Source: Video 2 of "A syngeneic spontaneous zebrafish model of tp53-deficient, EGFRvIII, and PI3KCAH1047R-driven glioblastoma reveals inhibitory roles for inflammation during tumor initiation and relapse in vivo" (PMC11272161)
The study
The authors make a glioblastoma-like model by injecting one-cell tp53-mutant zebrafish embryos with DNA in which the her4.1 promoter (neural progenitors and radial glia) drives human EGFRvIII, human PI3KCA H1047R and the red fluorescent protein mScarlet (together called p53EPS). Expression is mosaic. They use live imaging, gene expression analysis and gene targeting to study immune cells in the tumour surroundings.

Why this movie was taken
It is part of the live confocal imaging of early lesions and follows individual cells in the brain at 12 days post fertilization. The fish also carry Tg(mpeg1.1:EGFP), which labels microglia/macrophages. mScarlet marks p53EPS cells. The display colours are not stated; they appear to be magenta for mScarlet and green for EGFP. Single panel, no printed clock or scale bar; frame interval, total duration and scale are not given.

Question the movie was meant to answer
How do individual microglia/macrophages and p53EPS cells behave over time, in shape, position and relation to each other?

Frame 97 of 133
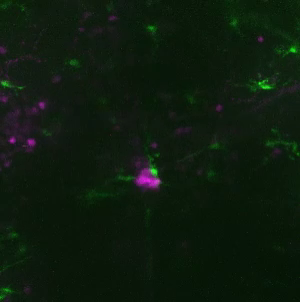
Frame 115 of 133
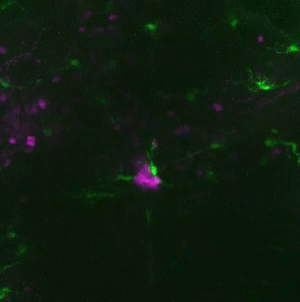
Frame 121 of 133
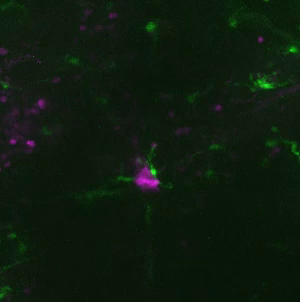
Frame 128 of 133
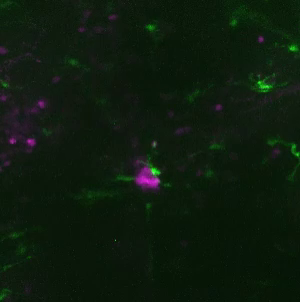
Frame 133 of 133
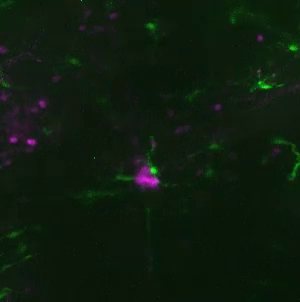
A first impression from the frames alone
Microglia/macrophage repeatedly wraps or handles a small p53EPS body without pulling it in. Seen: the extension reaches the small body from frame 103. EGFP overlap rises, halves at frame 121, peaks as a near-white spot at frames 127-132, then resolves at frame 133 into EGFP lying beside an elongated mScarlet body. The bridge to the microglial body thins to almost nothing while overlap is strongest, then returns. The body keeps its place relative to the mass throughout. Established: microglia can form phagosomes at the tips of branches, with the cell body staying elsewhere. Inference: this may be on-site handling, partial nibbling or a failed uptake of a small p53EPS cell or fragment. An EGFP strand lay beside this body from frame 1, so proximity alone is not new; the change in overlap is.

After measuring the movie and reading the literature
Immune cell process settles on tumour-model speck
In one event in a young zebrafish brain, a thin process of an immune cell comes to overlie a small tumour-model cell or fragment and stays for the last six recorded time points, but the images cannot show whether it touches it in depth, wraps it, nibbles it or handles it repeatedly.

The tests that would settle this cannot be run. No z-stack is available to show contact in depth, no marker shows a phagosome, and the recording stops while the process is still there. What follows concerns one event in one movie.

A microglia/macrophage sits on the upper flank of the central p53EPS mass, and just above lies a small mScarlet body, a cell or fragment. Late in the movie EGFP appears on that body. It is near zero at 17 time points, then 10, 19, 23, 13, 27 and 13 grey levels above background. Of 29 tracked mScarlet objects, only this one shows such a lasting step; 22 stay flat and 6 vary without one. Of 22 field positions newly occupied throughout the last six time points, 17 form one patch on and just below the body. A process runs from the soma towards it. A global focus shift or bleed-through does not explain this.

The richer account does not hold. Each image is shown six times, so the interval has six time points, the first damaged by motion. The 'peak' and the 'dip' are single images, and overlap never ends, so repeated handling is unsupported. The bridge at 127 is fainter but not gone. Radial profiles show no ring, although a simulated 4 px ring would be visible, and EGFP is strongest in a lower, soma-facing sector at frames 109-133. A tighter wrap cannot be excluded. The body loses no mScarlet and keeps its place, and its elongation was already present at 115.

Some measurements weaken my own reading. A strand with similar total EGFP lay 4-5 px to the left at frames 1-13, body mScarlet rises slowly over the movie, and red-green cross-talk is considerable at this scale. I therefore give process contact or an unfinished uptake attempt 0.7 and overlap at different depths 0.2. 'Without pulling it in' is true only up to the end of the recording.

The paper says that microglia/macrophages dynamically interact with p53EPS cells in this video and often contain mScarlet puncta, and Fig 3L-M shows and counts overlap. Its imaging Methods give no interval. I did not find this event described. The nearest result, Chia 2018, shows processes repeatedly contacting isolated AKT1+ cells without phagocytosis; tip phagosomes and aborted cups are known for apoptotic neurons. What remains new is one possible p53EPS example. Video 1 gives no clean repeat (0 of 1).

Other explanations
Probabilities exclude one another and, with the 0.7 above, sum to 1.
1. Projection overlap at different depths: 0.2. For: no z-stack; earlier nearby strand; slow rise in body mScarlet. Against: new EGFP patch coincides with the body and lasts six time points. The decisive test, orthogonal views, cannot be run.
2. Nibbling/trogocytosis: 0.04. Against: no mScarlet loss, no red piece seen leaving.
3. Focus change, bleed-through or bleaching alone: 0.03. Against: 22 of 29 objects flat in EGFP, reference bodies broadly steady. Cross-talk still limits shape readings.
4. Body is itself a phagocyte fragment carrying earlier-ingested mScarlet: 0.03. Untested.

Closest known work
Nearest: PMC5821457 (Chia 2018, passages read): mpeg1:EGFP microglia extend and retract processes onto isolated AKT1+ cells and flatten around them for hours without phagocytosis. Same: process on an isolated oncogenic cell, no uptake seen. Differs: oncogene, age, here a small body. Left as new: only one example in p53EPS.
PMC6685703 (2019, passages read): process contacts and wrapping of AKT1+ cells, ATP/p2ry12-dependent; mechanism untested here.
PMC5124743 (2016, passages read): process contacts on U87/U251 cells without engulfment; xenograft.
PMC9674339 (Möller 2022, passages read): branch-tip phagosomes and about 40% aborted cups; apoptotic neurons, 30-s imaging.
PMC5964317 (abstract only): microglial presynaptic trogocytosis; different target.

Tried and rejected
Resolvable ring around the body: not found; simulated 4 px ring would be hollow. Repeated handling: unsupported, one dip in one image. Vanished bridge: overstated. Nibbling: no mScarlet loss. Bottom-left body as a second uptake: mScarlet fell from 4,891 (frame 13) to 1,818 (frame 49) before the overlap. Drift about 3 px: tracked. Video 1 as replicate: unreliable. The first body/bridge script crashed partway and was rewritten.

